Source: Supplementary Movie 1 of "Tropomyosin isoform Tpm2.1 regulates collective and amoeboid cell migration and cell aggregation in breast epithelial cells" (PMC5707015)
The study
The authors lower Tpm2.1 with siRNA or shRNA in MCF10A cells, a non-transformed human breast epithelial line, and test what this does to several kinds of cell migration and to cell aggregation.

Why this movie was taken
It is one of a pair, (A) control and (B) Tpm2.1-silenced, filming wounded monolayers given EGF. Cells were kept 24 h without serum and growth factors, the monolayer was scratched with a plastic tip, and 100 ng/ml EGF was added. The file order suggests this is (B), Tpm2.1-silenced, but no label in the frames confirms it. Imaging is time-lapse DIC, with no fluorescent marker; grey relief shows cell outlines and surfaces. Single panel: at the start the cell sheet is at the top and the cell-free wound at the bottom. The printed clock runs from 0 to about 12 h 54 min. Scale bar 20 µm.

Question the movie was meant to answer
How do the wound edge and the cells along it behave over time after EGF, and how far, if at all, does the sheet move into the gap?

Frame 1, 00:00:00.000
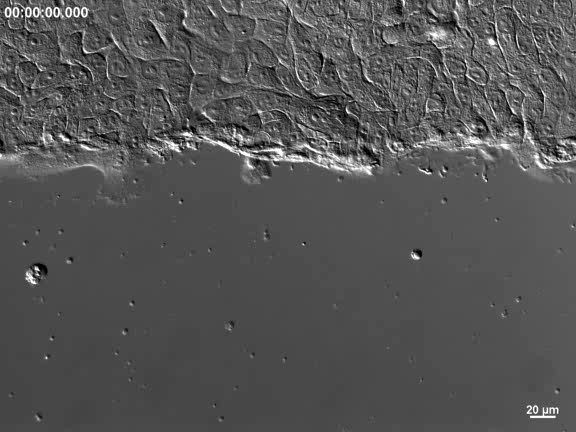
This is a sheet of MCF10A breast epithelial cells held together by cadherin junctions and anchored to the substrate by integrins, with actomyosin carrying tension across both. Scratching gives the border cells a free edge. In epithelia generally, EGF receptor signalling through Rac and Arp2/3 then drives lamellipodia from that edge, while junctions let the front cells pull followers along. Tropomyosins such as Tpm2.1 coat actin filaments, stabilising them and influencing myosin engagement, so losing Tpm2.1 could alter protrusion, contractility, adhesion or cohesion. The movie tests how that balance plays out; this is probably the silenced sheet, though nothing in the frame confirms it.

At time zero the sheet is intact but freshly injured. Behind the wound the cells are confluent and closely packed, with nuclei and nucleoli visible and raised ridges where neighbours meet or overlap. At the margin the cells form a thick, ragged, high-relief rim, probably torn and pushed back by the tip and perhaps recoiling under their own tension. Most of the edge has no broad lamellipodia; the thin, flat material at both ends of the margin, one piece with a concave border, could be early spreading or a torn remnant. The gap holds only debris and a few rounded bodies, probably dislodged cells, so cells entering it later should come from the sheet.

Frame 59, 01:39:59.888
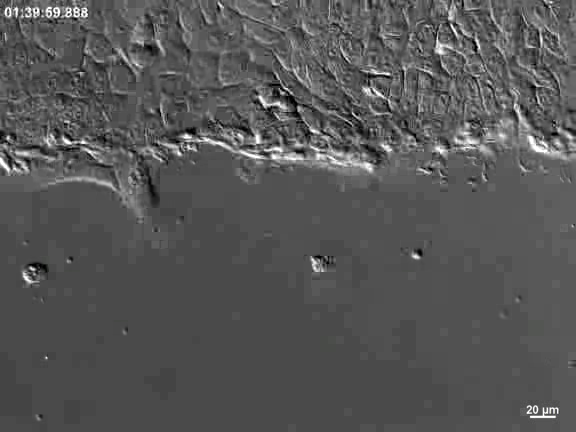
One border cell has begun to lead, while most of the margin has yet to respond. The thin material beside the concave edge now looks like living, spreading cytoplasm: it has become a pointed tongue whose granular body has advanced about 10–20 µm into the gap, gradually rather than in a burst. Rac–Arp2/3 actin assembly and new integrin adhesions probably drive it. The smooth concave edge beside it has also moved forward, and its arc suggests a contractile actin cable or membrane under tension between anchored points. Elsewhere the thick rim barely moves, and at the far end it pulls back about 10 µm within the first 40 minutes while its thin fringe withdraws, probably because a freshly cut edge recoils under tension. The sheet is not yet advancing as a front.

Within the sheet, several cells round up after about half an hour. At least two of them become two adjoining bodies that then flatten, consistent with mitosis. EGF normally takes many hours to bring resting cells to division, so these cells were probably already late in their cycle. Image compression obscures finer movements in the followers.

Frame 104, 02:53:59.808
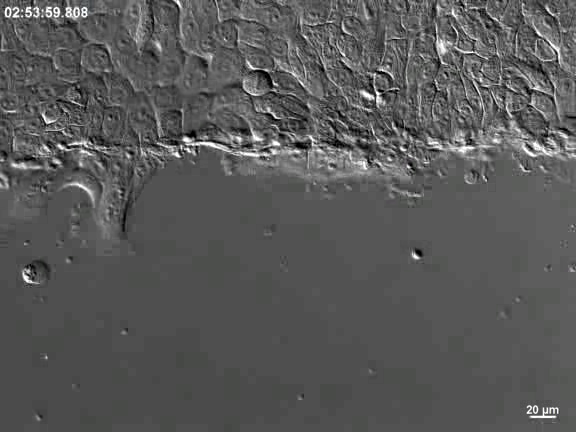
The wound response is spreading from one leader to more of the border. The leader's granular body has followed its tip about 15–20 µm further into the gap and about 20 µm along the wound toward the concave edge, so the cell is translocating, not just stretching. Thin, irregular ruffles form ahead of the tip and disappear within minutes, suggesting that actin-driven protrusions often fail to secure lasting adhesions. A second cell spreads beside the leader, then draws in against its flank, probably held by cadherin junctions.

The concave edge tightens into a narrower, steeper arc with little net advance as the leader swings toward it and cytoplasm spreads on its other side; this fits a tensed edge strung between advancing anchors. On that other side the thick rim itself moves out about 5–10 µm, the first sign of the sheet following. From about two hours, cells along the central margin also extend a broad, thin lamella, now roughly 15–20 µm wide. There the rim behind stays put, so protrusion precedes sheet movement.

One cell within the sheet rounds by about 02:10, becomes two adjoining bodies near 02:25 and flattens, consistent with division. Two others have become smoothly round, probably entering mitosis, though neither has visibly divided.

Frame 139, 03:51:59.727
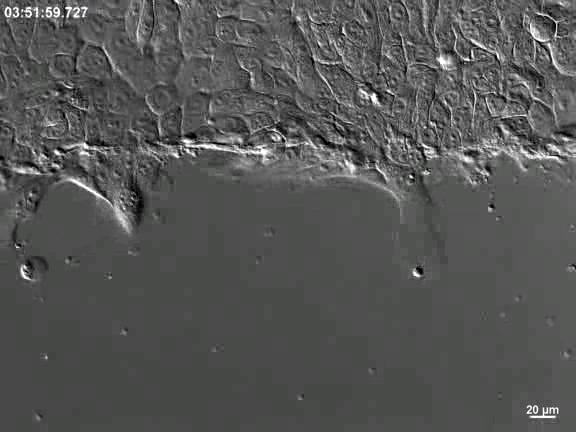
A second leader has emerged at the far end of the central lamella, and its advance is strikingly unsteady. It shoots a tongue roughly 50 µm into the gap within about 20 minutes, pulls most of it back and sideways in under 10, then spreads a rounded lobe and regrows to about 70 µm, pushing a small round body about 15 µm outward. Such cycles suggest Rac–Arp2/3-driven protrusion outpacing adhesion, with actomyosin retracting the poorly anchored front. As it regrows, the lamella beside it is drawn into a smooth arc, probably under tension.

The first leader fans out, withdraws and ends shorter and thicker, with no net gain. A cell across the earlier arc extends a thin process, so the arc reverses its narrowing and widens between separating anchors. The thick rim has not moved in the centre, so these leaders probe without the sheet following; only across the arc has it crept out, by about 10–15 µm since wounding.

One round cell briefly becomes two adjoining bodies that flatten, supporting mitosis; the other flattens without a clear division. Another has rounded deep in the sheet.

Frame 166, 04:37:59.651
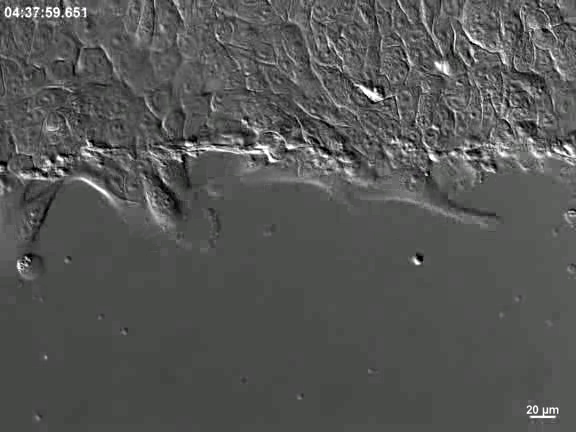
The two leaders now behave differently: the first moves its whole body, while the second keeps probing without holding ground. From about 04:15 the first leader's granular body swings roughly 25 µm along the wound with little forward gain, and a thin, ruffled lamella opens on its new leading side, so its polarity has probably turned. A neighbour with a visible nucleus lies between it and the tensed arc, apparently still attached and spreading. Across the arc, the other cell's body moves about 15 µm down its process, so it too is translocating.

The second leader withdraws its long tongue within eight minutes, extends sideways, reaches forward again by 04:22, then pulls back and sweeps into a sideways ridge. The repetition strengthens the case for protrusion with weak front adhesion. A neighbour beside it spreads a rounded lobe, but most of the rim remains in place.

The round cell deep in the sheet becomes two adjoining bodies, then flattens, consistent with division.

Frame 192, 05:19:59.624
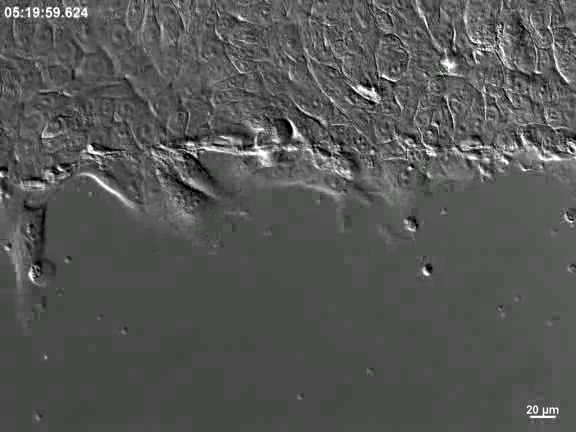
Followers are now moving in behind the first leader, while the second leader still protrudes without holding ground. The first leader's body shifts another 15–20 µm along the wound, broadening behind a persistent thin lamella. A granular neighbour spreads along its trailing flank, apparently still attached, so this has become a small migrating group, probably coupled by cadherin junctions.

Across the arc, the other leader straightens its process and moves further out. Thin cytoplasm, from it or a neighbour at the edge of view, reaches about 40–50 µm beyond. A round body at its tip shifts with it, suggesting contact and force transmission. The thick rim behind it advances another 8–10 µm, so here the sheet follows its leader.

The second leader flattens back to the margin by 04:52, then sends out a narrow tongue of roughly 60–70 µm between about 05:00 and 05:14, shoving the small round body about 15 µm on. Most of the tongue collapses within six minutes, leaving scattered ruffles: again rapid protrusion, probably weakly anchored.

A cell just behind the rim rounds up, perhaps entering mitosis. Away from the arc, most of the rim remains in place.

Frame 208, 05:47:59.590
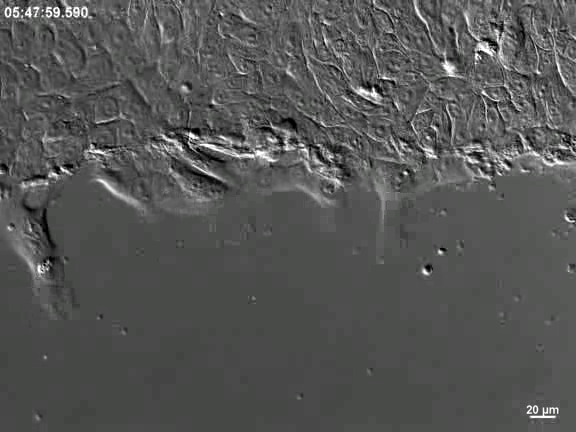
The cell that rounded just behind the rim has now probably divided: it stays smooth and round until about 05:34, becomes two irregular lobes by 05:40, then flattens, consistent with cytokinesis and respreading.

The second leader completes another protrusion cycle. It retracts by about 05:30, spreads a lobe again by 05:40, and ends with a narrow, straight process reaching roughly 50–60 µm into the gap. What is probably one debris particle is drawn toward the margin, then pushed out again, while a body just beyond stays still. The front therefore seems to grip and move a loose object, although its own substrate anchorage still looks poor.

The first leader withdraws its front by about 10 µm while its body shifts slightly along the wound, leaving a shorter, rounded lamella. Across the tensed arc, the other leader thickens its process with granular cytoplasm and turns its ruffled front toward the open gap, suggesting translocation with repolarisation. The rim behind them still holds its place.

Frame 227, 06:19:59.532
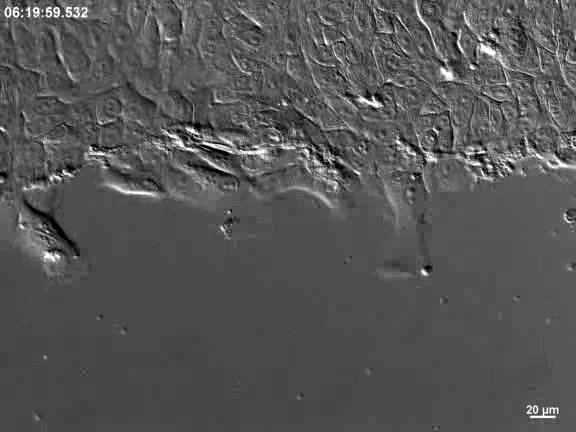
The second leader has built its broadest protrusion so far, though it is too early to say whether it will hold. Its narrow process shortens and leans sideways by 05:52, re-extends obliquely from 05:58, and meets the small round body by 06:14. By 06:20 it is a very thin sheet about 70 µm long with a blunt front roughly 35 µm wide. Fanning from a tongue into a lamella suggests Rac–Arp2/3 assembly spread sideways along the tip, perhaps helped by new adhesions. The round body, shoved along by an earlier tongue, barely moves on this contact, so the thin front probably exerts little force on it. At the base of the protrusion a cell body with a clear nucleus and nucleoli now lies about 30 µm beyond the thick rim, with a second nucleus beside it. Living cells here are therefore emerging past the rim, which is not the true front.

Across the arc, the other leader loses about 30 µm of its ruffled front within ten minutes, yet its granular body stays far out, becoming shorter and broader with a taut, straight inner edge. Retraction without body recoil suggests its rear and central adhesions hold better than its front. The first leader's group also draws in: its oblique edge swings nearly parallel to the wound, giving up 10–15 µm at one end. Most of the rim itself advances little.

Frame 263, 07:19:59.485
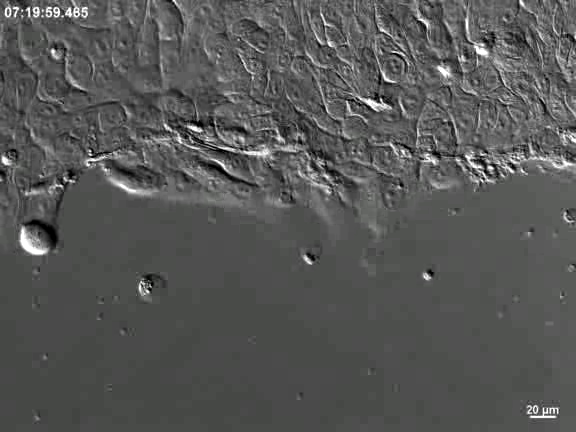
The leader across the arc stops crawling and rounds up, probably to enter mitosis. It is still spread and granular at 06:40, contracts by 06:50, and is a smooth sphere about 29 µm wide by 07:00. Cells that rounded earlier within the sheet were only 21–25 µm wide, so this one holds roughly twice their volume and may carry extra genomes. Mitotic rounding normally combines RhoA-driven cortical tension, swelling pressure and dismantled adhesions; a loose body like the one that rode on its tip now tumbles free nearby. Detachment or early death remains possible, since it has not divided by 07:20, though it does not bleb or drift away. Its rounding exposes flat cytoplasm still bridging it to the rim, probably a follower, and the rim here has moved another 5 µm, so this end has gained ground.

The second leader's broad lamella did not hold: it narrows by 06:30, collapses by 06:40, and briefly reaches out again before shrinking to smaller lobes. The nucleated cells at its base stay put beyond the rim.

Between these leaders, the first leader's group sends out a thin tongue around 06:50 and withdraws it within ten minutes. Nearby cytoplasm then fills much of the central arc, leaving a straighter shared front, while the central rim stays put.

Behind the rim, a cell rounds near 06:26 and by about 07:00 has become two adjoining bodies, consistent with division.

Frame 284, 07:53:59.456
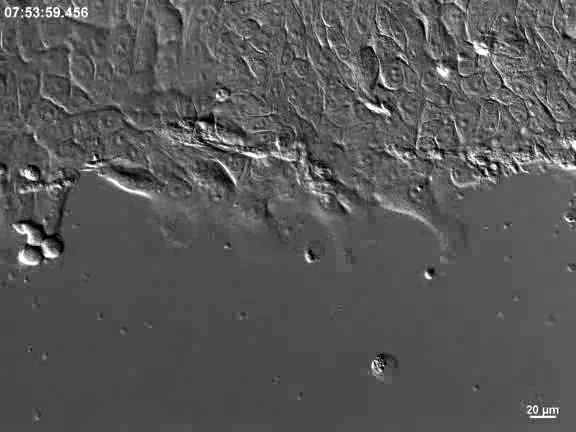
The leader that rounded up at the end of the arc now undergoes what is probably a multipolar mitosis. The single sphere stays smooth until about 07:30, bulges into three lobes by 07:36, and by 07:42 has split into at least three rounded bodies, one elongated and itself knobbed. This fits several spindle poles directing several furrows, perhaps from extra centrosomes; the cell's large size would suit an earlier failed division, and in other cell types tetraploid cells are known to divide this way (PMC3208627). The bodies are large and stay clustered, which argues against early death, but blebbing fragmentation or incomplete cytokinesis cannot be excluded. None has respread, so this leader's advance remains suspended.

The second leader repeats its cycle: a broad sheet reaches the small round body by 07:26, narrows, extends again by 07:42, shortens by 07:50, then regrows. Its edge ends as a smooth curved flank, probably under tension.

From about 07:42, the first leader's group spreads thin, ruffled lamellae 30–40 µm beyond its straighter front. Protrusion is therefore widening along the centre, and the end of the central rim nearest the second leader is carried about 8–10 µm outward, while the crest of the rim behind the first leader stays where it was.

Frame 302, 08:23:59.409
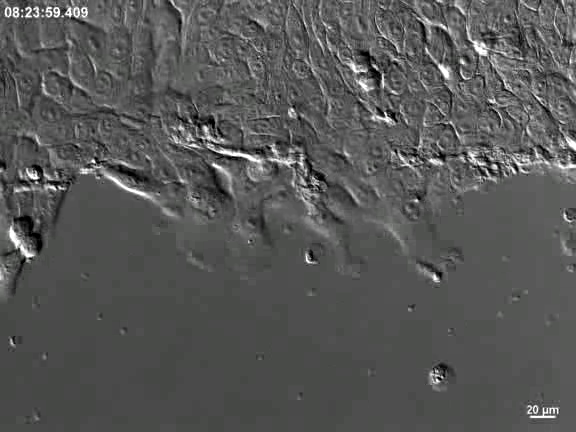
At least one product of the leader's probable multipolar division is alive and moving again. The outermost of the clustered bodies begins to flatten by about 08:00, and by 08:24 it has spread a thin sheet roughly 30 µm further into the gap. This weakens the idea of blebbing death and suggests that integrin adhesions re-form as mitotic cortical tension relaxes. The other two bodies stay rounded and touching, so incomplete separation remains possible.

The first leader's group gains ground: its lamellae move about 15 µm outward, and a granular, nucleus-bearing body advances behind them, so cell bodies are following protrusion here. The tensed edge lengthens toward this group, probably pulled along by it. The neighbouring end of the central rim is carried out another 5 µm or so, while the crest of the rim hardly moves.

The second leader retracts around 08:04, broadens again by 08:10, and then narrows to a ridge touching the small round body.

Deep in the sheet, a cell is round by 08:00 and becomes irregularly lobed by 08:24, probably dividing.

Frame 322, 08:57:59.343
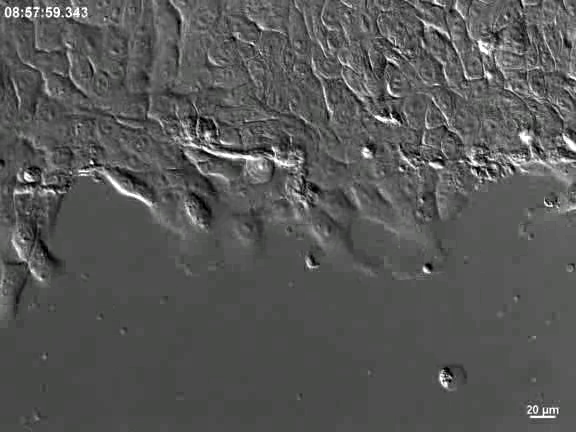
The wound edge continues to advance with nucleated cell bodies as well as lamellae. In the first leader's group, one granular body compacts while a nucleus-bearing neighbour lies within the lamella ahead of it. Beneath the second leader, flat cells with visible nuclei now lie about 40 µm beyond the thick rim. The rim itself moves unevenly: its end between the two leaders is carried out another 6 µm or so, about 30 µm since wounding, and the part across the arc has moved about as far, while its central crest has barely shifted. It is probably damaged or piled-up material that the sheet drags along in places and passes in others.

The second leader keeps a long, oblique ridge until about 08:46. The ridge then fades, and by 08:58 a thin sheet fills the bay beside it, joining its neighbour's front. This is fast, probably Rac–Arp2/3-driven spreading, not yet proven stable.

The remaining products of the probable multipolar division flatten and turn granular, and the outermost reaches about 15 µm further, so death is unlikely. The lobed cell deep in the sheet flattens by 08:36, consistent with division. At the far end of the margin, thin cytoplasm starts spreading and a loose body shifts beside it.

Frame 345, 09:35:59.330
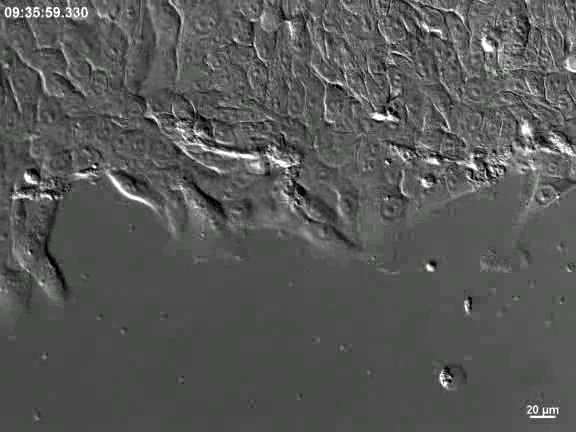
Nucleated cells are now entering the gap at both ends of the margin, while the centre gives some ground back. At the far end, the thin cytoplasm seen earlier proves to belong to a spreading cell. Its nucleus comes into view beyond the rim by about 09:10. Its ruffled front then advances in bursts until, by 09:36, a thin lamella reaches roughly 70 µm past the rim, flanked by straight, apparently tense edges.

At the other end, the products of the probable multipolar division stretch into migrating shapes, one front gains about 20 µm, and the rim behind them moves out another 5 µm.

The thin sheet beside the second leader loses its outer part by about 09:20, so that gain did not hold. The flat nucleated cell there stays spread but slides about 25 µm along the wound toward the first leader's group, so this leader has given up pushing outward and is probably being drawn sideways by attached neighbours. In the first leader's group, ruffles sweep sideways while a nucleus slides back about 10 µm, suggesting contraction or pulling by attached neighbours.

A cell deep in the sheet rounds by 09:16, then becomes irregular and starts to flatten, probably dividing.

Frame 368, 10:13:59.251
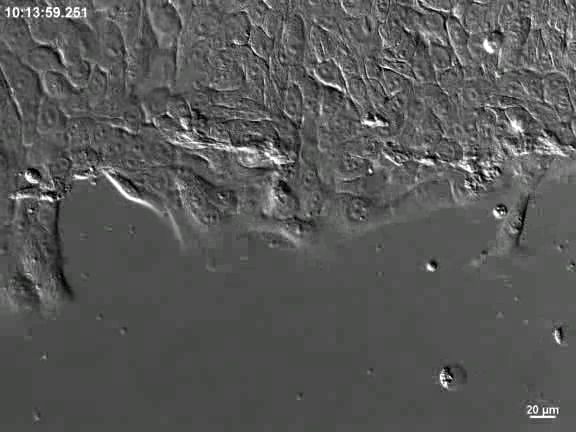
The cell at the far end now brings its body into the gap behind a front that largely holds. Its nucleus moves about 30 µm outward and along the wound, mostly between about 10:00 and 10:08, as the cell narrows into an elongated body trailing back to the rim. Its ruffled tip gains only a little sideways reach. A fast body shift after slow spreading fits anchored front adhesions, with actomyosin pulling the rear forward. A loose round body ends against its flank.

The centre again trades position rather than advancing. The long central ridge shortens into a compact body, and the nucleus beneath the former second leader keeps sliding, a further 25 µm along the wound toward the first leader's group, probably drawn by its neighbours. Beside it, thin cytoplasm fills the bay by about 10 µm, leaving a smooth, probably tense edge.

At the other end, the probable division products consolidate into one broader, granular column with little further gain, so they remain alive and spread.

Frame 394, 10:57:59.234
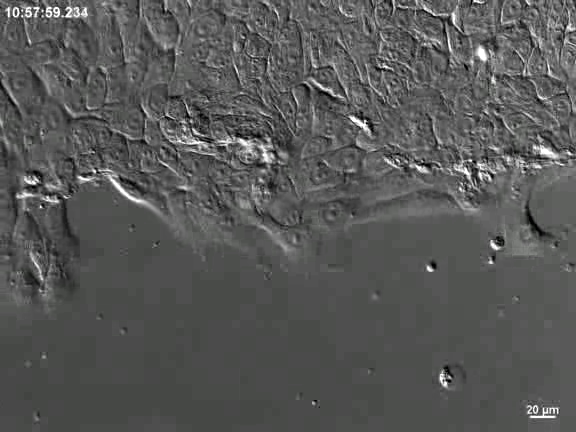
The far-end leader holds its gain for now and appears to be linked to the rim by a wider sheet of cells. Its nucleus creeps only about 10 µm further out, but thin cytoplasm fills in behind and beside it, probably partly from followers. Until about 10:42 its outer flank stays straight; by 10:58 the flank bows into a concave arc as its foot swings about 20 µm along the wound, suggesting a contractile edge strung between the rim and a foot that can still shift. The loose round body travels about 25 µm outward with this cell, again suggesting contact.

In the centre, thin ruffled lamellae broaden from the first leader's group, and a nucleus now lies close to the front. The nucleus beneath the former second leader slides another 20 µm toward this group, while the bay's smooth edge gives ground nearby but gains slightly at its other end.

At the opposite end, the granular column pinches into raised, spindle-like bodies from about 10:36 without a lasting gain, so the probable division products are contracting or overlapping rather than advancing.

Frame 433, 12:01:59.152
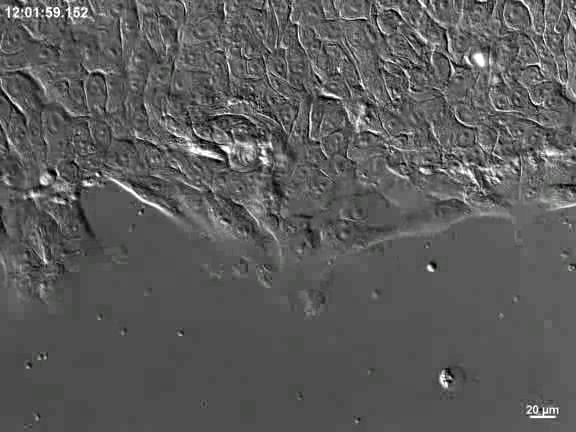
The far-end leader loses its forward hold. Its foot releases abruptly at about 11:01, within roughly four minutes, and the cell contracts into a raised spindle lying along the wound, which then slides toward the edge of view. This probably reflects failed front adhesions under actomyosin tension. The front here gives up roughly 30 µm, although thin cytoplasm, apparently from followers, remains beyond the rim. The loose round body is drawn along with the cell, again suggesting contact.

The centre now gains ground. The first leader's group sends out ruffles that appear and vanish at several sites, and by 12:02 one reaches about 40 µm beyond its earlier front. Nuclei sit close behind; the one beneath the former second leader stops sliding and moves about 15 µm outward instead. The bay's smooth edge moves out by 15–20 µm beside this group, perhaps pulled by it, so this part advances collectively.

At the opposite end, the probable division products respread, and their inner flank becomes a concave arc as a thin foot extends toward the centre, without a clear outward gain.

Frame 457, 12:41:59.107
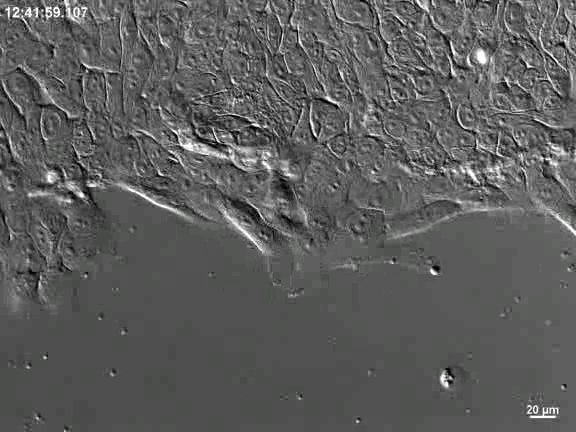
The central group now steers its protrusion along the wound rather than straight out. Its outermost ruffle folds back by about 12:10. By 12:22 a thin, ruffled sheet has swept sideways in front of the bay to the small round body, 60–80 µm from its base. It shortens by 12:36, then reaches the body again by 12:42, so Rac–Arp2/3-driven protrusion still outpaces durable adhesion. A nucleus shifts about 10–15 µm the same way, suggesting that the cell behind it is repolarising.

On the group's other flank, the thin lamella draws in and leaves a raised, spindle-shaped cell with a sharp, straight edge, probably under actomyosin tension. Only a narrow tongue remains at its tip. The bay's edge also gives back a few micrometres beside another elongating cell.

At the far end, a taut edge swings about 20 µm outward at the limit of view, partly regaining lost ground; whether the former leader pulls it is unclear. The probable division products flatten into clearly outlined cells without net advance.

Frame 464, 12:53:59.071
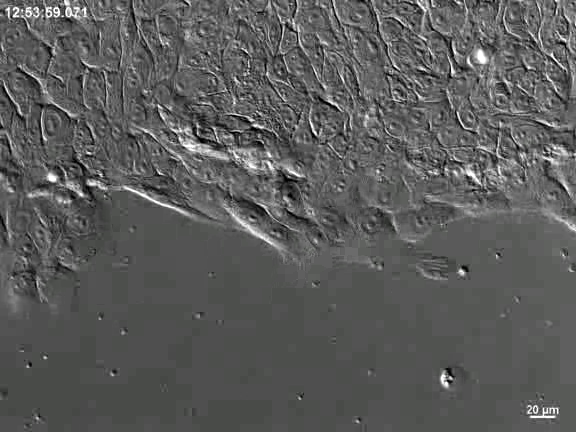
The central cells still push along the wound more than straight into it. The sideways sheet stays extended this time, its tip thrown into parallel ruffles, and the small round body beyond, which the second leader's tongues also used to shove, moves steadily about 20 µm further along. The sheet is probably pushing it.

Behind the sheet, the spindle-shaped cell slides 10–15 µm the same way, while the narrow tongue at its tip withdraws by about 20 µm, leaving a short, ruffled fan. Protrusion therefore seems to be shifting to the new direction, with actomyosin probably drawing the body along. The elongated cell beside the bay flattens and spreads 5–10 µm outward.

By the end, the gap remains open. Nucleated cells lie roughly 40–60 µm beyond the old rim in the centre, advancing as a ragged, partly collective front. The rim has been carried about 40 µm outward across the arc and 20–25 µm toward the far end, yet its central crest lies within 10 µm of where it began, so the sheet has followed unevenly. Whether this protrusion without durable anchorage reflects Tpm2.1 loss needs the paired control.

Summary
MCF10A border cells, freed by scratching and given EGF, protrude into the gap, probably through Rac–Arp2/3 actin assembly. Integrin adhesions and actomyosin then convert protrusion into body movement, while cadherin junctions probably couple leaders to followers. The response started locally: one leader by 01:40, then others by about 04:00. One repeatedly extended tongues of 50–70 µm and withdrew them within minutes, suggesting weak front anchorage. Across a tensed arc, another leader moved out, rounded near 07:00, split into at least three bodies by 07:42 and respread; the rim behind it was carried out steadily from about two hours. By about 06:20 nucleated cells under the second leader had passed the bright rim, which is probably damaged or piled-up material rather than the true front. A far-end leader advanced from 09:10 and lost its hold abruptly near 11:01, while central cells gained ground and then steered along the wound. At least eight cells within the sheet rounded and probably divided, but most of the gain came from cells moving out of the sheet.

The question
The movie largely answers how far this edge moves: on average nearly 60 µm in 12 h 54 min, but very unevenly, and the wound stays open. Comparing 00:00 with 12:54, central nucleated cells lie about 40–60 µm beyond the old rim, the column beside the arc reaches roughly 100 µm or more, and the arc's apex moves only 10–20 µm. The sheet follows on both sides, with the rim carried about 40 µm across the arc and 20–25 µm toward the far end, while its central crest stays within 10 µm. The 04:38 frame shows isolated leaders, 07:54 and 10:14 show cells filling in between them, and 12:54 shows a connected but ragged front. In the paired movie, presumably the control, the front advances about 70 µm as a more even band, with the rim moving 30–70 µm everywhere and the cells behind keeping pace. So this pair does not show faster closure here, but a less even advance. It cannot show whether Tpm2.1 loss causes this: identity is unconfirmed, and each movie is one field.

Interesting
First, a leader split into at least three bodies (07:36–07:42). Its sphere was about 29 µm wide, against 21–25 µm for rounded cells in the sheet, so roughly twice their volume, and one smooth sphere became three-lobed within minutes. This could be multipolar mitosis of a tetraploid cell, which occurs in other cell types (PMC3208627), perhaps after an earlier failed cytokinesis. Confidence is moderate for a three-way division, low for any link to Tpm2.1. Tubulin, centrosome and histone imaging, with event counts in control and silenced cells, would test it.

Second, tongues extended repeatedly without holding, though they could shove a small round body about 15 µm, which could mean that front adhesions fail to mature. I am confident of the cycling, less so of its cause. Paxillin and actin imaging, traction measurements, kymographs, and rescue with siRNA-resistant Tpm2.1 would test this.

Third, a smooth concave edge persisted for the whole movie while cells on either side advanced, perhaps a contractile cable that restrains the margin and redirects neighbours sideways. Confidence is moderate for tension and low for a cable. Laser cutting, myosin light chain staining and local blebbistatin would distinguish a cable from stretched membrane.

